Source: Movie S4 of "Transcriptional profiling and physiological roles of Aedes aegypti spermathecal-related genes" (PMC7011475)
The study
The authors compare RNA from spermathecae (the female sperm-storage organs) of virgin and inseminated Aedes aegypti mosquitoes, choose eight transcripts, knock each down by injecting dsRNA into adult females, and examine survival, eggs, spermathecae and stored sperm. Each female has one large and two smaller spermathecae; each has a duct, gland cells and a rounded, cuticle-lined reservoir that holds sperm in its lumen.

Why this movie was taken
It is part of the check on stored sperm after knockdown. It shows a freshly dissected spermatheca, in PBS under a cover slip, from an inseminated female injected with dsRNA against a putative Na+/Ca2+ exchanger (AeSigP-66,427), five days after a blood meal according to the caption (the methods mention day three). Controls received dsRNA against EGFP. Transmitted light microscopy at room temperature, single view; no fluorescent marker is mentioned. Frame interval and scale bar are not given; the paper cites reservoir diameters of about 100 or 75 µm.

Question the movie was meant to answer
What is the motility of the sperm inside the reservoir of this dsRNA-injected female?

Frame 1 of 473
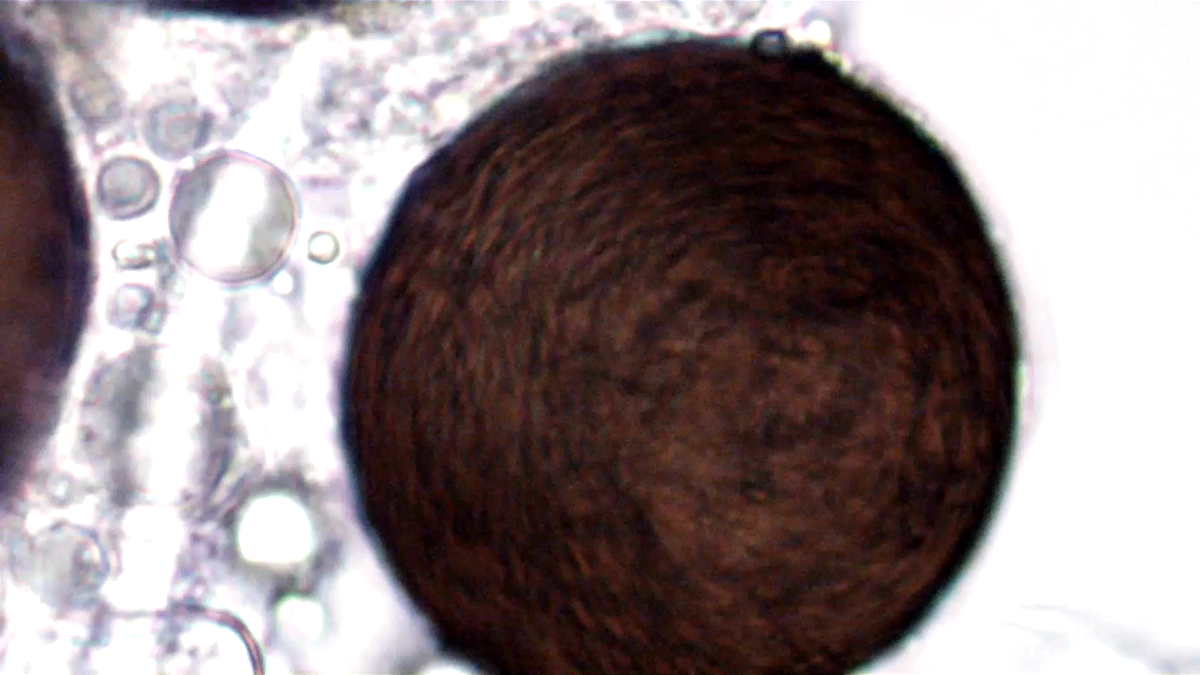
The spermatheca is the female mosquito's long-term sperm store. A tanned cuticular capsule encloses the sperm, while gland cells secrete into the lumen and a duct links it to the reproductive tract, where eggs are fertilized as they are laid. Females usually mate once, so these sperm must stay viable through successive egg batches. In other work on Ae. aegypti, sperm are sluggish soon after entering storage but become rapidly motile within about a day, and each is a thread about 250 µm long, mostly flagellum (PMC6898104).

The experiment asks whether that motility persists after dsRNA against a putative Na+/Ca2+ exchanger. Such exchangers usually extrude Ca2+ using the Na+ gradient, and Ca2+ can tune flagellar beating. The dsRNA most likely acts on female tissue, so any effect on sperm would probably come through the lumen's ions or secretions.

Here the reservoir is heavily stocked: fine curved strands, evidently packed sperm, follow its wall and surround a less ordered centre. Aedes sperm are longer than the capsule is wide, so bending and co-alignment are expected. The cuticle looks intact, and parts of what are probably the other two reservoirs lie alongside. The round bodies in the tissue between may be droplets or vesicles released by dissection. Sperm were therefore transferred and retained, but alignment alone cannot show whether they are swimming.

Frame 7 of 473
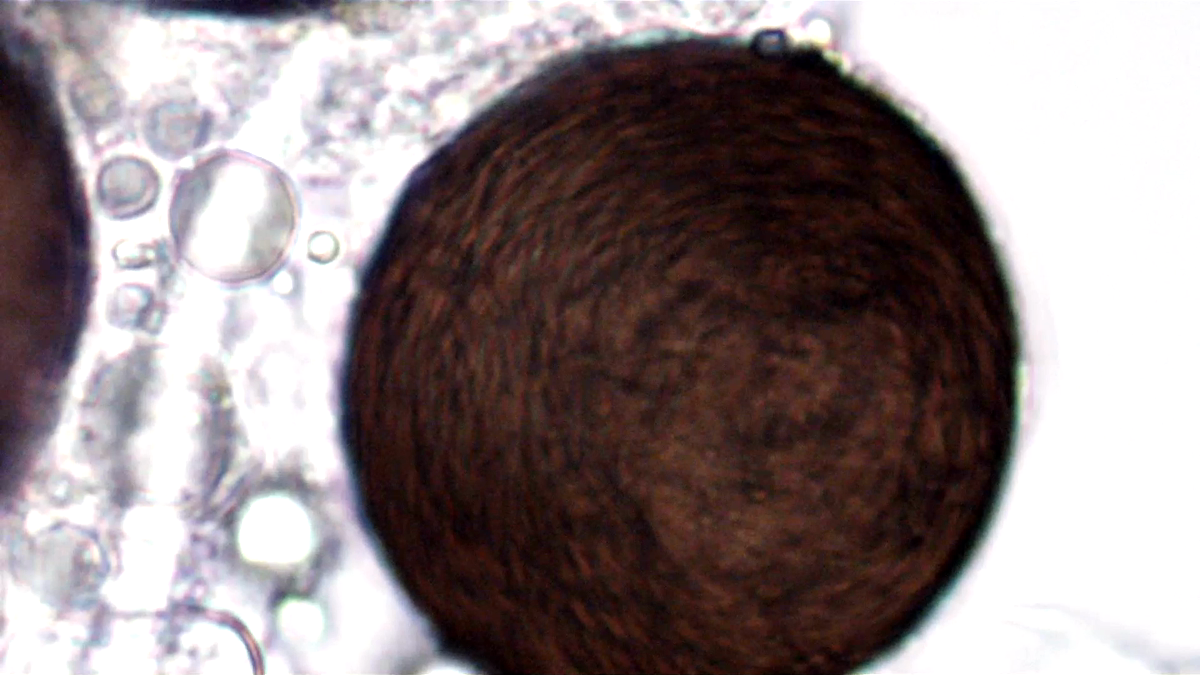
The stored sperm show no movement over these first frames. The strand pattern in the layer along the wall and in the less ordered centre at frame 7 is almost the one seen at frame 1, and the capsule, the neighbouring reservoir and the droplets outside hold still too. The small differences in faint texture are no larger inside the reservoir than video compression produces, so they do not report flagella bending or sliding.

The broad arrangement persists, with aligned strands around the less ordered centre, and several coarser patches stay in place, perhaps because they lie in the capsule wall rather than among the sperm. No circulation can be read. So short a stretch, at an unknown frame interval, cannot separate resting sperm from slow ones, so no effect of the dsRNA can be inferred yet.

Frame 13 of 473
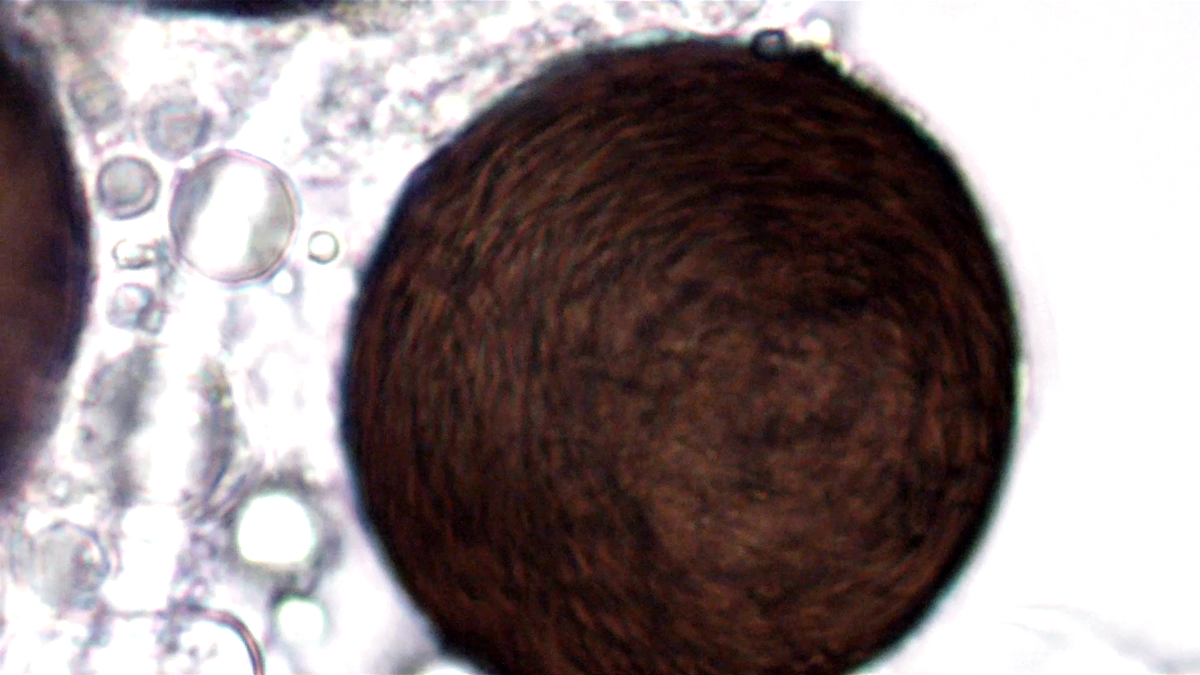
The stored sperm show no net movement over this interval. Individual strands can be followed throughout: a forked pair near the wall keeps its position and curvature, and the aligned layer around it shifts no more than neighbouring frames flicker.

If the mass were circulating quickly, strands along the wall should slide past fixed marks, such as the small diamond-shaped spot that is probably in the capsule wall. They do not do so visibly, so this layer is either quiescent or moving too slowly to detect over six frames of unknown spacing. Sperm sliding exactly lengthwise along shared paths would be harder to see, although strands that begin and end within the layer would still shift.

Stillness this brief cannot be assigned to exchanger knockdown, since dense packing or time in PBS could also slow flagella. A longer stretch, compared with the EGFP-dsRNA control, is needed.

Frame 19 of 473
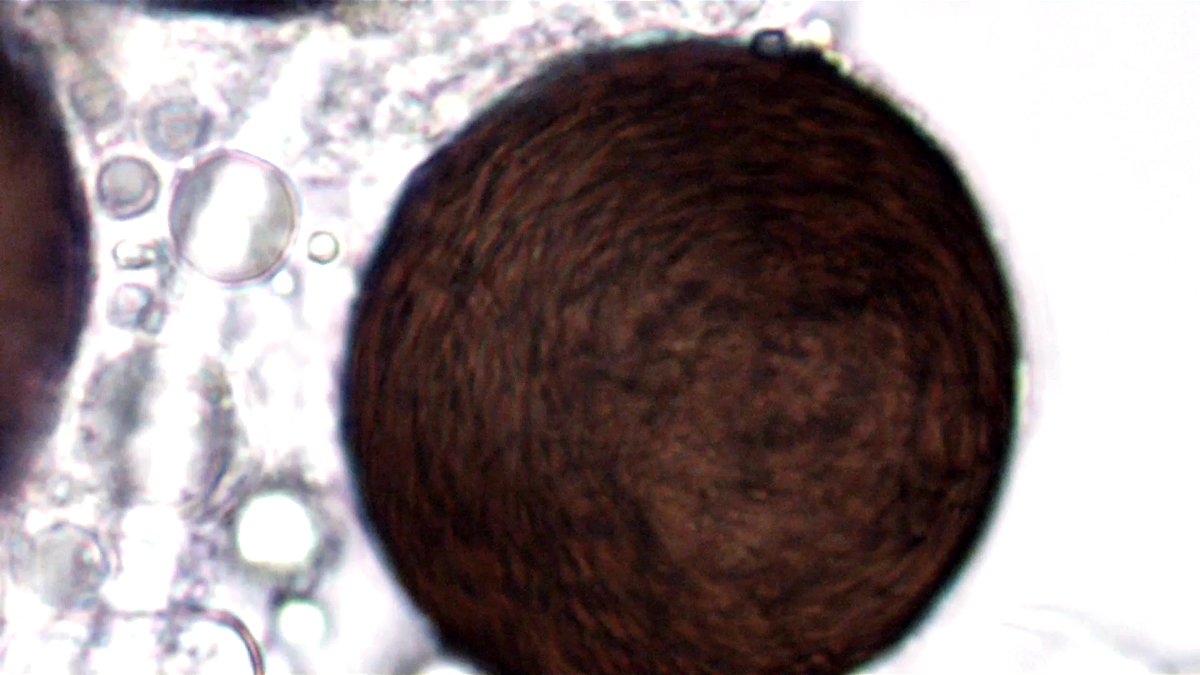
The stored sperm remain in place over this interval, both against the wall and in the less ordered centre. Beside the diamond-shaped spot a small dark gap between strands looks clearer about midway through, but it does so in a single step shared by fine texture all over the reservoir. That is a video refresh rather than local sliding of a few flagella, and the strands on either side of the gap keep their positions.

The spot itself, the capsule edge, the droplets outside and the main dark patches of the centre also stay where they were, so there is no sign of sperm streaming through the bundle. If flagella are beating, they are neither transporting the mass nor visibly displacing their neighbours. Slow collective swimming remains possible at an unknown frame interval, and nothing yet separates a dsRNA effect from normal crowding.

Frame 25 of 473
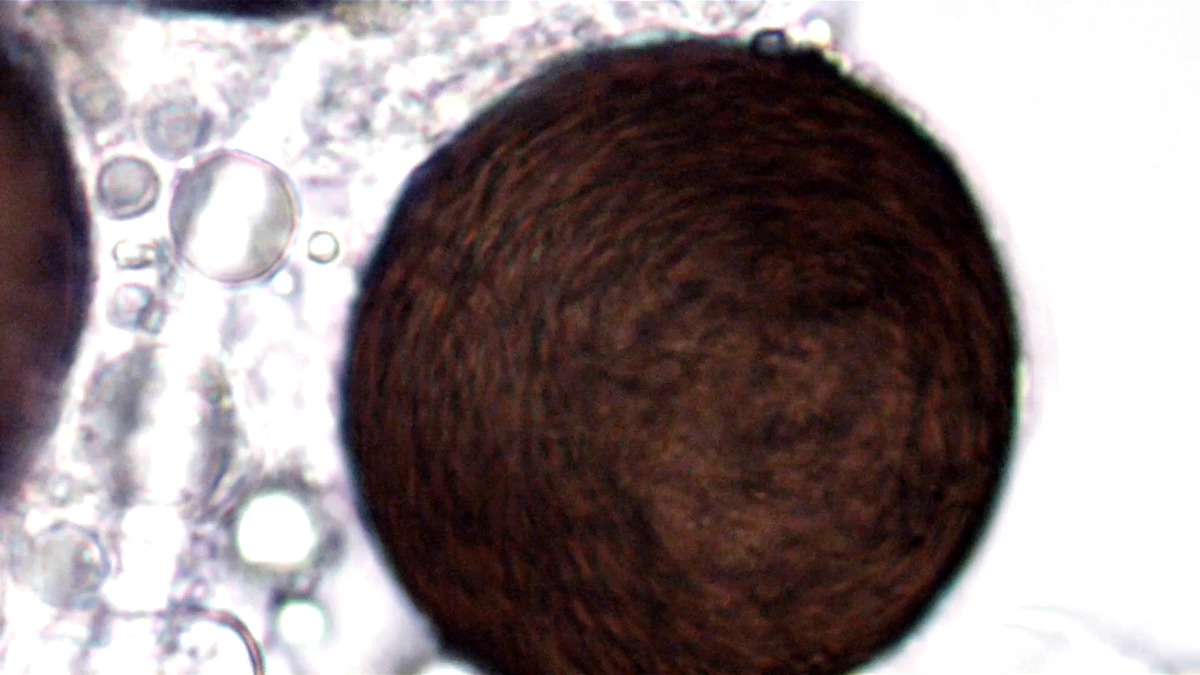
The stored sperm show no progressive sliding or circulation, and the fine strand pattern changes only in a single step at the last frame. Beating flagella would be expected to shift the pattern from frame to frame, so this abrupt change, shared with the tissue outside, is a refresh of the compressed video rather than a sudden burst of swimming.

The refresh also tests whether compression had been hiding slow movement, because each one redraws the picture afresh. Compared with the previous refresh eight frames earlier, the strands have the same courses, gaps and curvature, so no hidden displacement has built up.

The diamond-shaped spot and the main dark patches in the centre persist as well. The sperm are therefore still over this stretch, though it is short, and nothing in it says whether exchanger dsRNA is the reason.

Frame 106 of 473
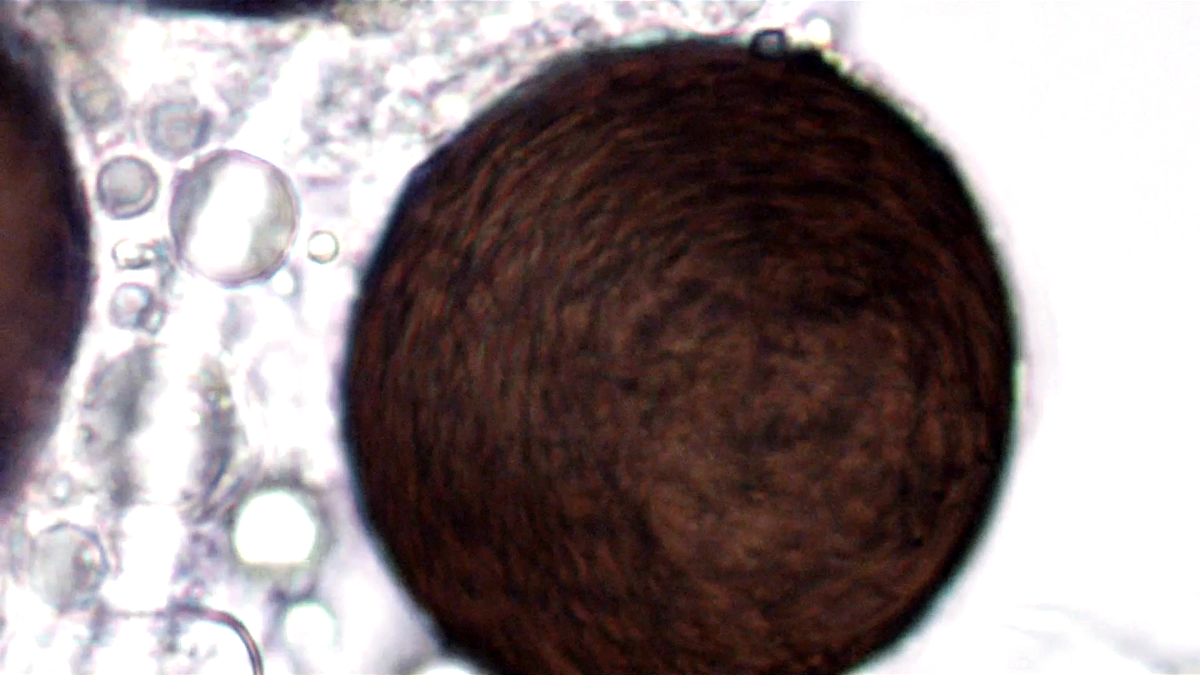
The sperm mass stays in place over this much longer stretch. Nearly to the end, strands in the aligned layer can be matched one for one with those at frame 25, and the less ordered centre keeps its dark patches, so neither circulation nor slow sliding has rearranged the bundle. Only in the last two frames does the fine pattern begin to alter, and the tissue outside alters with it, which marks the start of a focus change rather than a flagellar response.

Outside the capsule, the material around a bright vesicle becomes more even and a smaller neighbouring droplet shifts and sharpens slightly. This happens gradually, before the focus begins to move, while the capsule and larger droplets stay put, so loose dissected material is probably drifting or settling in PBS. Slow movement in the preparation is thus visible when it occurs, which makes the stillness of the sperm more convincing. Weak or absent motility would be compatible with an altered lumen after exchanger knockdown, but crowding or dissection could produce the same picture.

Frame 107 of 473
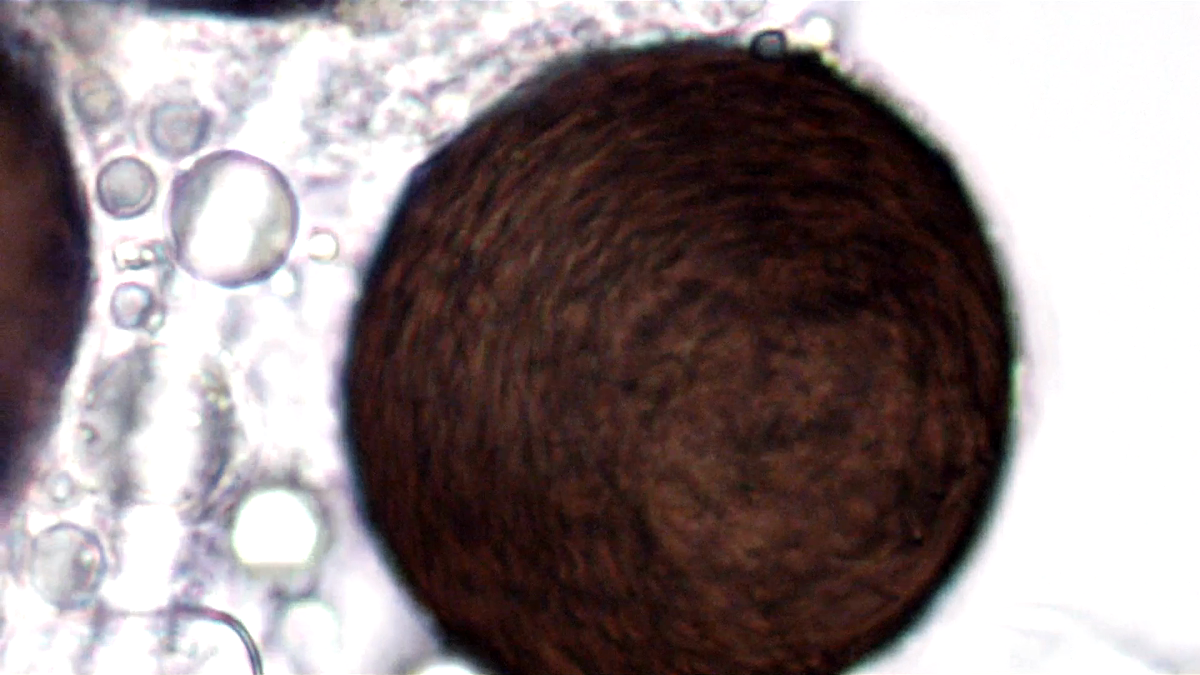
The stored sperm show no identifiable movement in this single-frame step; the view is moving into a different depth of the bundle. Strands inside the capsule and droplets outside it change their rims and sharpness together while holding their positions. A change shared by tissue outside the capsule cannot come from flagella inside it, so refocusing is the cause.

The store remains full, with its layered packing intact: the aligned strands still curve along the wall and the less ordered centre keeps its dark patches. One frame is too short to exclude slow sliding or restrained beating, so this step says nothing new about motility or the exchanger dsRNA.

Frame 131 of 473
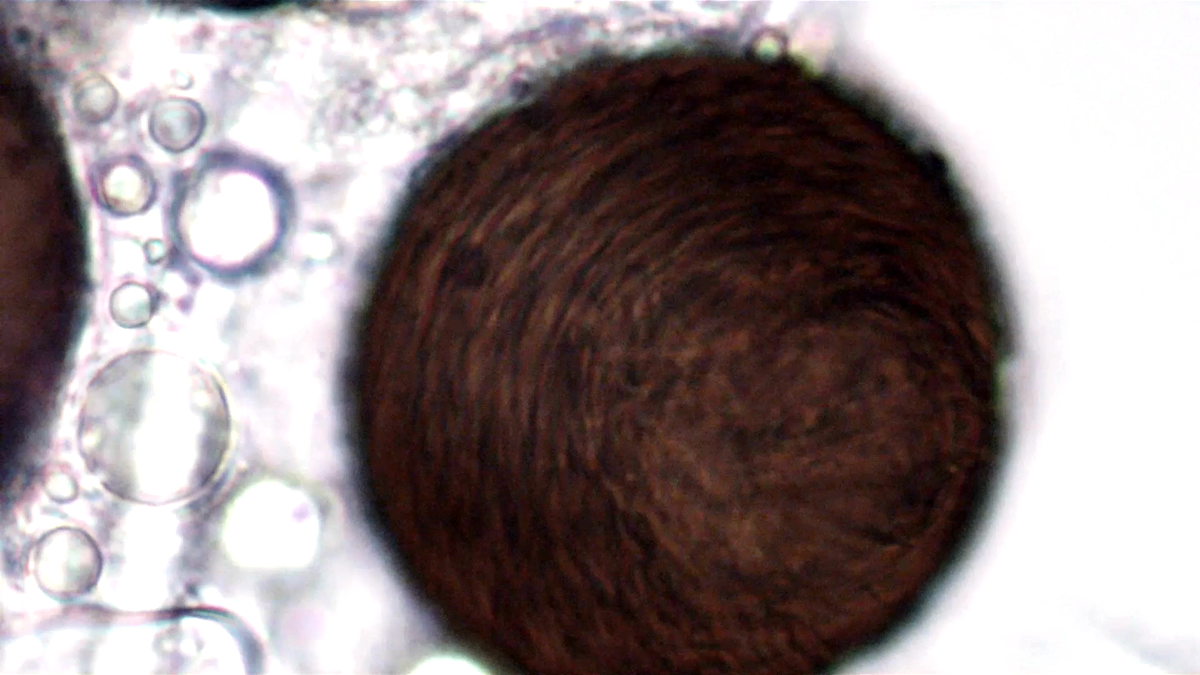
The sperm store now comes into view at a different depth, so this interval informs us about packing more than swimming. The large vesicle beside the neighbouring reservoir gains a crisp outline while the one above it develops a thick dark rim and the capsule edge softens; a focus change, fast at first and then a slow creep, explains these opposite changes better than swelling.

At this level the sperm again form long, co-aligned arcs sweeping round an off-centre, less ordered core, so the bundle is organised through some depth of the lumen. Long flagella confined by a rounded wall would produce such coiling. A round dark spot emerging near one side is probably a feature in or on the capsule wall, perhaps a gland-duct opening, although a droplet pressed against the capsule would look similar.

While the focus creeps, the arcs show no obvious circulation. Different sperm may be in view than before, so the altered strands are not evidence of beating, nor of a dsRNA effect.

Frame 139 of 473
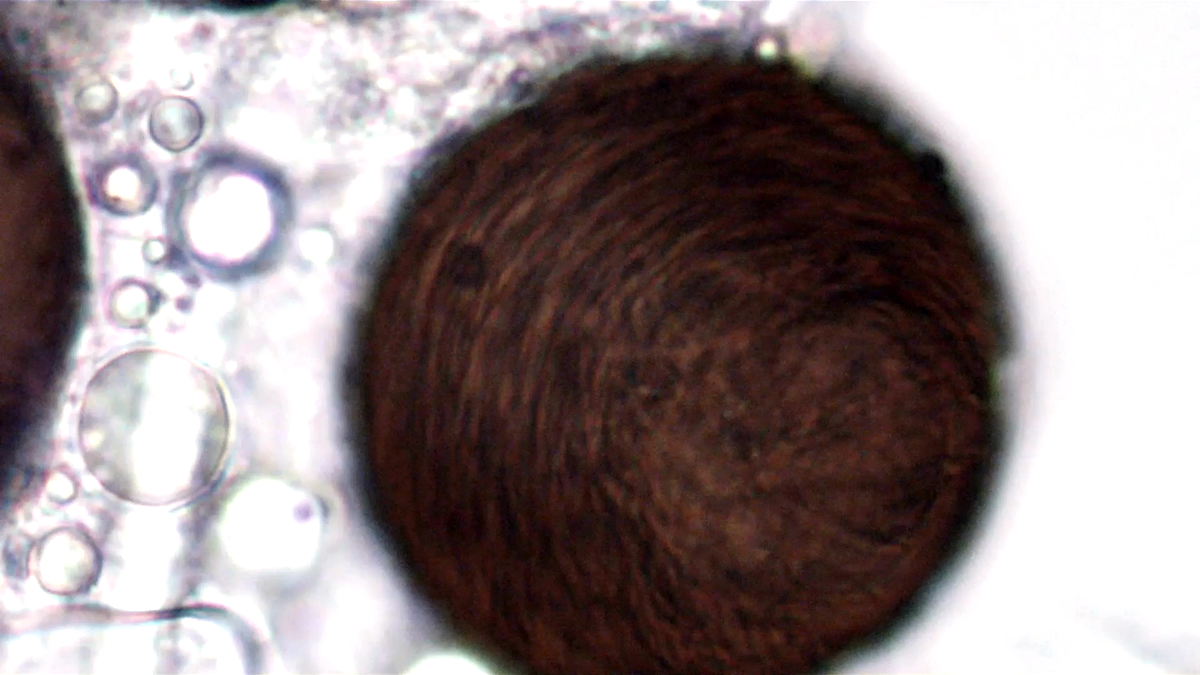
The sperm mass keeps its coiled arrangement with no visible circulation, as focus continues to creep through the preparation. Long arcs still sweep round the off-centre core. The fine strands within and around the core have changed, but vesicles outside the capsule alter their rims over the same frames while staying in place, and a small granule already faintly visible against the bright vesicle beside the reservoir sharpens. The strand change is therefore explained by depth.

The round dark spot in the aligned layer sharpens into a defined disc without being carried along the arcs. That strengthens the idea that it belongs to the capsule wall, perhaps where a gland ductule enters, and makes it a useful landmark. No strands can be followed streaming past it. Faint local bending could be hidden while the focus is changing, so this interval leaves motility and any dsRNA effect unresolved.

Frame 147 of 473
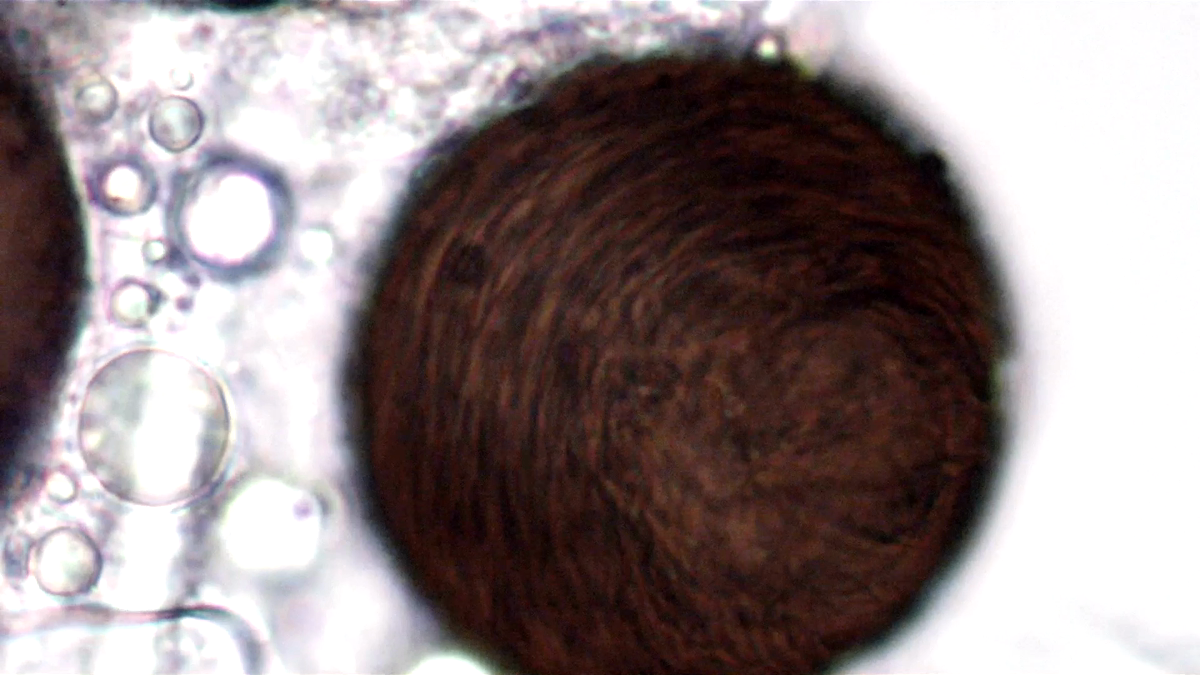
The sperm in both the aligned arcs and the off-centre core stay where they are, and this is a fair test because the focus is close to steady until the very end. The vesicles outside the capsule, including the one with the small granule, keep the same rims. The fine mottling of the core softens and is redrawn in one step near the end, which is a video refresh; before and after it the core's dark streaks and pale flecks occupy the same places. Nothing here requires flagella to bend or slide.

The long arcs keep their course, the dark curved band bordering the core stays in place, and no strand streams past the wall disc. In the last frame the view starts to refocus. Sperm in this layer therefore look still rather than beating without coordination, and whether that reflects exchanger knockdown, crowding or time in PBS needs the EGFP-dsRNA control.

